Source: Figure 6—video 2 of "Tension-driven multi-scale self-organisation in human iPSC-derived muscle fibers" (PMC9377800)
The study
The authors grow human muscle fibers (myofibers) in flat culture from myogenic precursors made from induced pluripotent stem cells, on Matrigel-coated dishes without patterned guidance or tendon cells. They study how the fibers and their contractile units, the sarcomeres, become organised, and whether mechanical tension plays a part.

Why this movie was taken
It belongs to live imaging of single myofibers in low-density cultures, done to follow the sarcomere pattern directly over time. The cells derive from the NCRM-1 line, with mKate2 (a red fluorescent protein) fused by CRISPR to the endogenous α-actinin-2, a component of the Z-discs that border each sarcomere. No drug treatment or laser cut is described for this movie. It is a single panel; the displayed colours appear to be an intensity scale (dark blue low, yellow-white high), not separate markers. Imaging was by spinning disc microscope with a 60× oil objective, as z-stacks over 10 µm. One frame every 15 min for 4 h; the clock is printed in hours. Scale bar 20 µm.

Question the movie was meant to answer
How do the shape and position of the myofiber, and the α-actinin-2 pattern inside it, behave over these hours?

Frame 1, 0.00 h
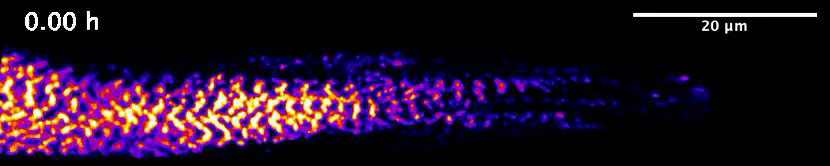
This is one end of a human myofiber, a multinucleated cell formed by fusion of myogenic precursors and held to Matrigel without tendon cells. Its contractile machinery is built from myofibrils, chains of sarcomeres in which α-actinin-2 crosslinks the actin filaments of neighbouring sarcomeres at the Z-disc, while myosin between the Z-discs pulls them together. Because mKate2 is fused to the endogenous protein, the signal maps Z-discs and their precursors. In other muscle systems, anchored fiber ends let myosin-generated tension build, and that tension is thought to help align sarcomeres; the movie will test whether fiber shape, position and Z-disc pattern hold steady or change together.

At the start the fiber is already striated but not fully ordered. In the thicker shaft, α-actinin-2 forms short, crooked Z-disc segments about 2 µm apart, some joined sideways into zigzags, so neighbouring myofibrils are only partly in register; farthest from the tip the pattern is more mesh-like. Toward the tapering tip, the myofibrils thin into separate beaded rows with much weaker signal, probably fewer or less mature. A faint patch at the very end may mark a substrate adhesion, though one frame cannot show whether it bears load.

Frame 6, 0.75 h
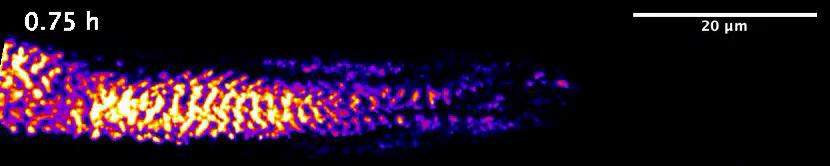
The fiber end is giving way and the cell is shortening. The tip draws back about 14 µm in 45 minutes, roughly 4–6 µm per step, while Z-discs deeper in the fiber move much less, so this is not just stage drift. Any adhesion at the tip is therefore not a fixed anchor. The gradual retreat suggests adhesions slipping or being remodelled under myosin's pull, rather than an abrupt snap, though 15-minute sampling could miss small jumps.

The contractile lattice shortens with the cell, and along its whole visible length. Z-disc spacing in the central beaded row near the tip falls from about 2.2 to 1.8 µm, in the shaft from about 2.1 to 1.8 µm, and probably also, by a smaller amount, in the row along one edge. The visible fiber loses about 19% of its length, close to the 14–20% lost per sarcomere, so ordinary sliding of thin filaments inward, once resistance drops, can account for most of the retreat. In the shaft, Z-disc segments crowd together and the α-actinin-2 signal intensifies, probably more from compaction than new synthesis. The faint distal myofibrils also bunch up, although some disassembly there cannot be excluded. Sideways alignment remains imperfect.

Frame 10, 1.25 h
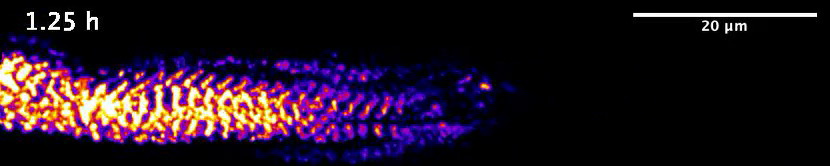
The fiber is still shortening, but its tip is beginning to slow: it draws back about 5 µm in the first 15 minutes and 3.5 µm in the next, while the shaft shifts only about 1 µm per step. The retreat still looks like adhesions yielding or sliding under load.

Contraction is now clearest in a neighbouring myofibril. In the beaded row along one edge, Z-disc spacing falls from about 1.85 to 1.65 µm, while the central row and the shaft pause near 1.8 µm. The rows thus shorten along broadly the same course but not in lockstep, which hints at loose sideways coupling; the difference of 0.1–0.2 µm is small. Myosin filaments in vertebrate muscle are about 1.6 µm long, so the edge-row sarcomeres are probably near the point where thick-filament ends meet the Z-discs and force drops (the classical view, PMC11936678).

Further retreat must then come partly from less-ordered material near the tip, where separate α-actinin-2 spots merge into a smeared wedge. A brightening spot travels back with the tip, perhaps a sliding adhesion or compacted Z-disc material.

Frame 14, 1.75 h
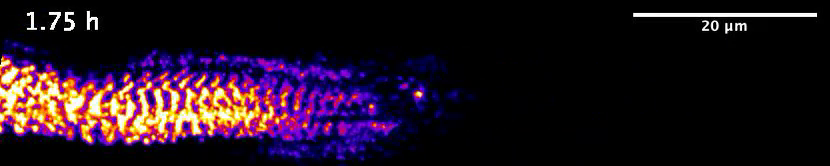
The fiber end is still contracting, and the shortening is now concentrated where the shaft meets the thin myofibrils. The brightening tip spot draws back about 4 µm, then 3 µm. A second α-actinin-2 spot about 5 µm behind it moves almost in step, so that part of the tip is being towed in, while the shaft again shifts by only about 1 µm. Crumpling of the tip itself therefore adds little here.

All the rows keep shortening. In the central beaded row, Z-disc spacing falls from about 1.8 to 1.5 µm, with the last few discs closer still; in the edge row it falls from about 1.65 to 1.45 µm while the row slides back and loses contrast; in the shaft it falls slightly, to 1.7 µm. Spacing in the thin rows is now below thick-filament length, so these sarcomeres are probably overcontracted or losing their regular structure, although tilt of the tip away from the dish would also make them look shorter. The edge row's terminal wedge shortens mainly in the second step.

Some shaft discs now look straighter and more ladder-like, but segments at neighbouring levels are still joined obliquely. Crowding alone evidently does not bring the rows into full register over this time.

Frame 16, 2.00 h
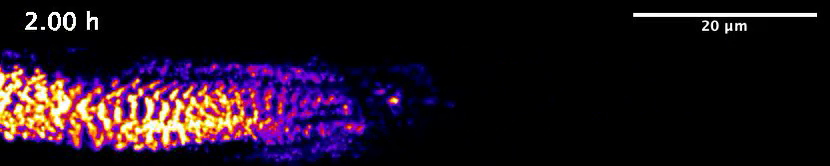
The fiber end keeps contracting, but the load is now pulling the terminal region in as nearly one unit. The brightest tip spot draws back about 2.7 µm, slightly less than in the step before. The last disc-like spot of the central row and the two spots in the edge-row wedge move almost exactly as far, so their spacing is preserved. Little shortening therefore occurs within this end zone; only the wedge's faint outer tail pulls in about 1 µm further.

The shaft shifts back by about 1.3 µm, half as far and by nearly the same amount along its length, so the lost length is taken up where shaft and thin myofibrils meet, among crowded Z-discs that are hard to follow individually. The tip spot also swings sideways by about 0.7 µm, but the shaft swings the same way by 0.5–1 µm, so this is probably bending of the fiber rather than a sign of how firmly the tip is held. Equal movement of the different rows need not mean Z-disc coupling: a common pull or shared cortex would do the same. The shaft's striations persist, still crooked and only partly aligned.

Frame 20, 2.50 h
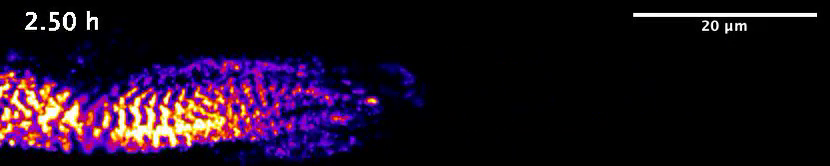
The fiber end shortens more slowly now. Its tip spot draws back only about 0.6 µm by 2.25 h, no farther than the shaft, so the end mostly shifts as a whole. It then pulls in another 1.7 µm by 2.50 h, with the edge row's terminal spots, while the shaft moves about 0.3 µm in its deeper part and 0.7–0.9 µm nearer the tip. Sarcomere-bearing material therefore compacts again, with the movement graded along the fiber. This uneven pace would suit grip that holds briefly, then slips.

In that second step a faint arc beyond the tip spot lags, moving only about 0.4 µm. The bright spot is therefore not the cell's outermost end, and some peripheral material may still be attached.

The shaft also develops a waist: one side draws inward by roughly 1.5 µm, and Z-disc segments there dim and fragment. Local myofibril loosening or loss is possible, but bending or twisting could look similar. Discs on either side of the waist do not move apart, so it is not clearly being stretched. Distal shaft striations persist.

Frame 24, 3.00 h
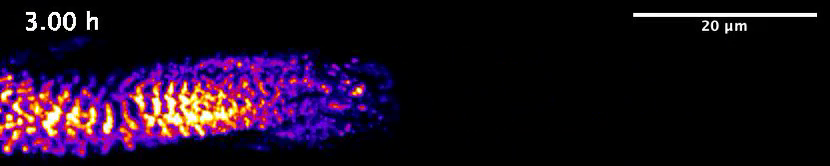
The fiber end is nearly at rest. The tip spot draws back about 1 µm by 2.75 h and then only about 0.4 µm. Discs in the distal shaft barely move in the first step, so material between them and the tip shortens by roughly 1 µm; in the second step they shift about 0.4 µm toward the tip. The deeper shaft shifts the same way by a similar amount, so this may be the fiber sliding or straightening as a whole and does not show that the tip has found a grip.

The faint peripheral arc, which lagged before, follows the tip in by about 2 µm, so whatever held it has probably let go.

The waist becomes a deep one-sided notch at 2.75 h as the deeper shaft swings sideways, then fills in again by 3.00 h, and Z-disc segments now cross it. Complete myofibril loss there therefore looks unlikely; bending or rolling fits better. Sarcomere length now differs across it, however: spacing is about 1.5–1.65 µm on the tip side but about 1.9–2.2 µm on the deeper side, so the distal sarcomeres are the more contracted. Distal striations survive, still crooked and joined sideways, with little gain in alignment.

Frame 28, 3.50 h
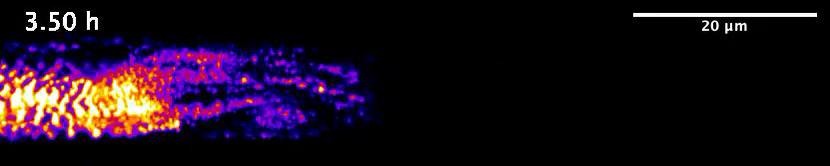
The myofibrils break near the fiber's end and the shaft collapses back from it. Between 3.00 and 3.25 h the whole visible fiber shifts back only about 0.9 µm, yet the fine Z-disc lattice that filled the region beyond the densely striated shaft disappears from its middle. A cavity poor in α-actinin-2 opens there, its signal falling to about a third, while strands along both sides persist. By 3.50 h the shaft's dense front has withdrawn roughly another 6 µm, while the terminal material follows by only about 3 µm, drawing the side strands out as if the end is still partly held or simply lags.

The distal shaft loses its sarcomeres in the same step: discs regularly spaced at about 1.6 µm at 3.25 h become a bright granular mass with no clear repeat by 3.50 h. The local signal rises sharply, but the total over the visible fiber end hardly changes, so this is compaction rather than synthesis. Just behind the mass, discs crowd from about 1.9 to 1.6–1.7 µm and bend into chevrons whose centres lie farther from the tip. In the same study's laser point cut of a mature myofiber, discs beside the cut bow away from it in this way and then collapse into a dense clump within seconds. The likeness makes rupture of central myofibrils under tension the likeliest reading, with overcontraction of the freed sarcomeres, although nothing here cut the fiber and membrane rupture with calcium entry could do the same.

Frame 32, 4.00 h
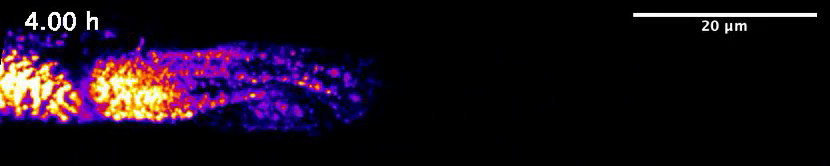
A second break now opens, deeper in the shaft, behind the collapsed granular mass. By 3.75 h Z-discs on the deeper side pull back about 1 µm while the mass moves about 0.4 µm, and a notch forms at one edge. By 4.00 h the notch becomes a cleft about 1.5–2 µm wide across the shaft with no resolvable Z-discs. Faint diffuse α-actinin-2, at about a third of the neighbouring signal, still bridges it, so the myofibrils are interrupted but the cell is probably not severed. The cleft lies close to the earlier waist, on the boundary between longer deep sarcomeres and the overcontracted distal ones, a plausible weak point.

The mass, already granular at 3.50 h, rounds off on its cleft side and moves about 1.3 µm toward the tip as a unit, while the deeper discs move about 0.6 µm the same way. The terminal strands have stopped retreating and shift outward slightly, fitting recoil after losing the shaft's pull and some remaining grip at the end. Uneven contraction against that grip probably tore the shaft, though local disassembly or folding could contribute. Deeper Z-discs persist as crooked, bent segments with poor regularity: over four hours, this fiber's shortening brought no lasting gain in alignment.

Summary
A myofiber shortens when myosin pulls actin filaments anchored at α-actinin-2 Z-discs. Its length and order depend on adhesions at its ends and coupling between myofibrils. Here the end grip yields. From 0 to 0.75 h the tip draws back about 14 µm, then retreats more slowly to about 36 µm by 3.00 h, turning a long taper into a blunt end. Sarcomeres shorten throughout: Z-disc spacing falls in the distal myofibrils from about 2.1–2.2 to 1.8 µm by 0.75 h and 1.4–1.5 µm by 1.75 h, and in the shaft from 2.1 to about 1.6 µm by 2.00 h, with small differences in timing between rows. From about 2.25 h retreat becomes uneven, as if grip catches and slips. At 3.25 h the lattice of the central distal myofibrils is lost; by 3.50 h the shaft has recoiled, its discs bow and its distal part has collapsed into a dense, granular mass. By 4.00 h a second break, a cleft bridged only by diffuse α-actinin-2, separates that mass from the deeper shaft. Myosin pull against uneven grip is the likeliest cause, but force was not measured.

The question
This movie answers it clearly for this fiber's end and only partly for fibers in general. The end does not hold its position or shape: it retracts, blunts and finally breaks internally (0.00, 1.25, 3.00, 3.50 and 4.00 h). The Z-disc pattern changes with it: it first compacts while staying periodic, then is lost within about half an hour in the distal part. Some shaft discs look straighter at 1.25–2.00 h than at 0.00 h, but any gain in alignment was local and did not last. In the companion movie of this study, a fiber that stays extended across most of the field for about 48 h becomes more regularly striated. Loss of anchorage and loss of order thus go together, which fits a need for sustained tension, but one retracting fiber without a force readout cannot show cause.

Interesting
1. The array collapses after hours of orderly shortening, and breaks inside the fiber rather than at the tip. The bowed discs and dense clump resemble those beside a laser point cut in this study, so sudden release of tension is a good candidate. The later cleft forms near an earlier waist, where longer and shorter sarcomeres met. I am confident of the loss of Z-disc pattern, less of tearing. Membrane and actin labels, calcium imaging and low-dose blebbistatin would test this; lower light exposure would check for phototoxicity.

2. Neighbouring myofibrils shorten nearly together but not in lockstep, and Z-discs later bow. Sideways links may be immature: desmin joins myofibrils laterally, and mutant desmin disrupts their lateral lattice (PMC5431221). I am only moderately sure of the unequal shortening, which is small; the bowing is clear. Tracking individual discs faster in desmin-depleted and control fibers would test it.

3. The retreating tip carries a brightening α-actinin-2 spot, and a faint arc beyond it lags at 2.50 h before following by 3.00 h. The spot could be a sliding adhesion or compacted Z-disc debris, and the arc a last attachment; confidence is low. Co-imaging talin or paxillin, with traction force microscopy, would tell these apart.

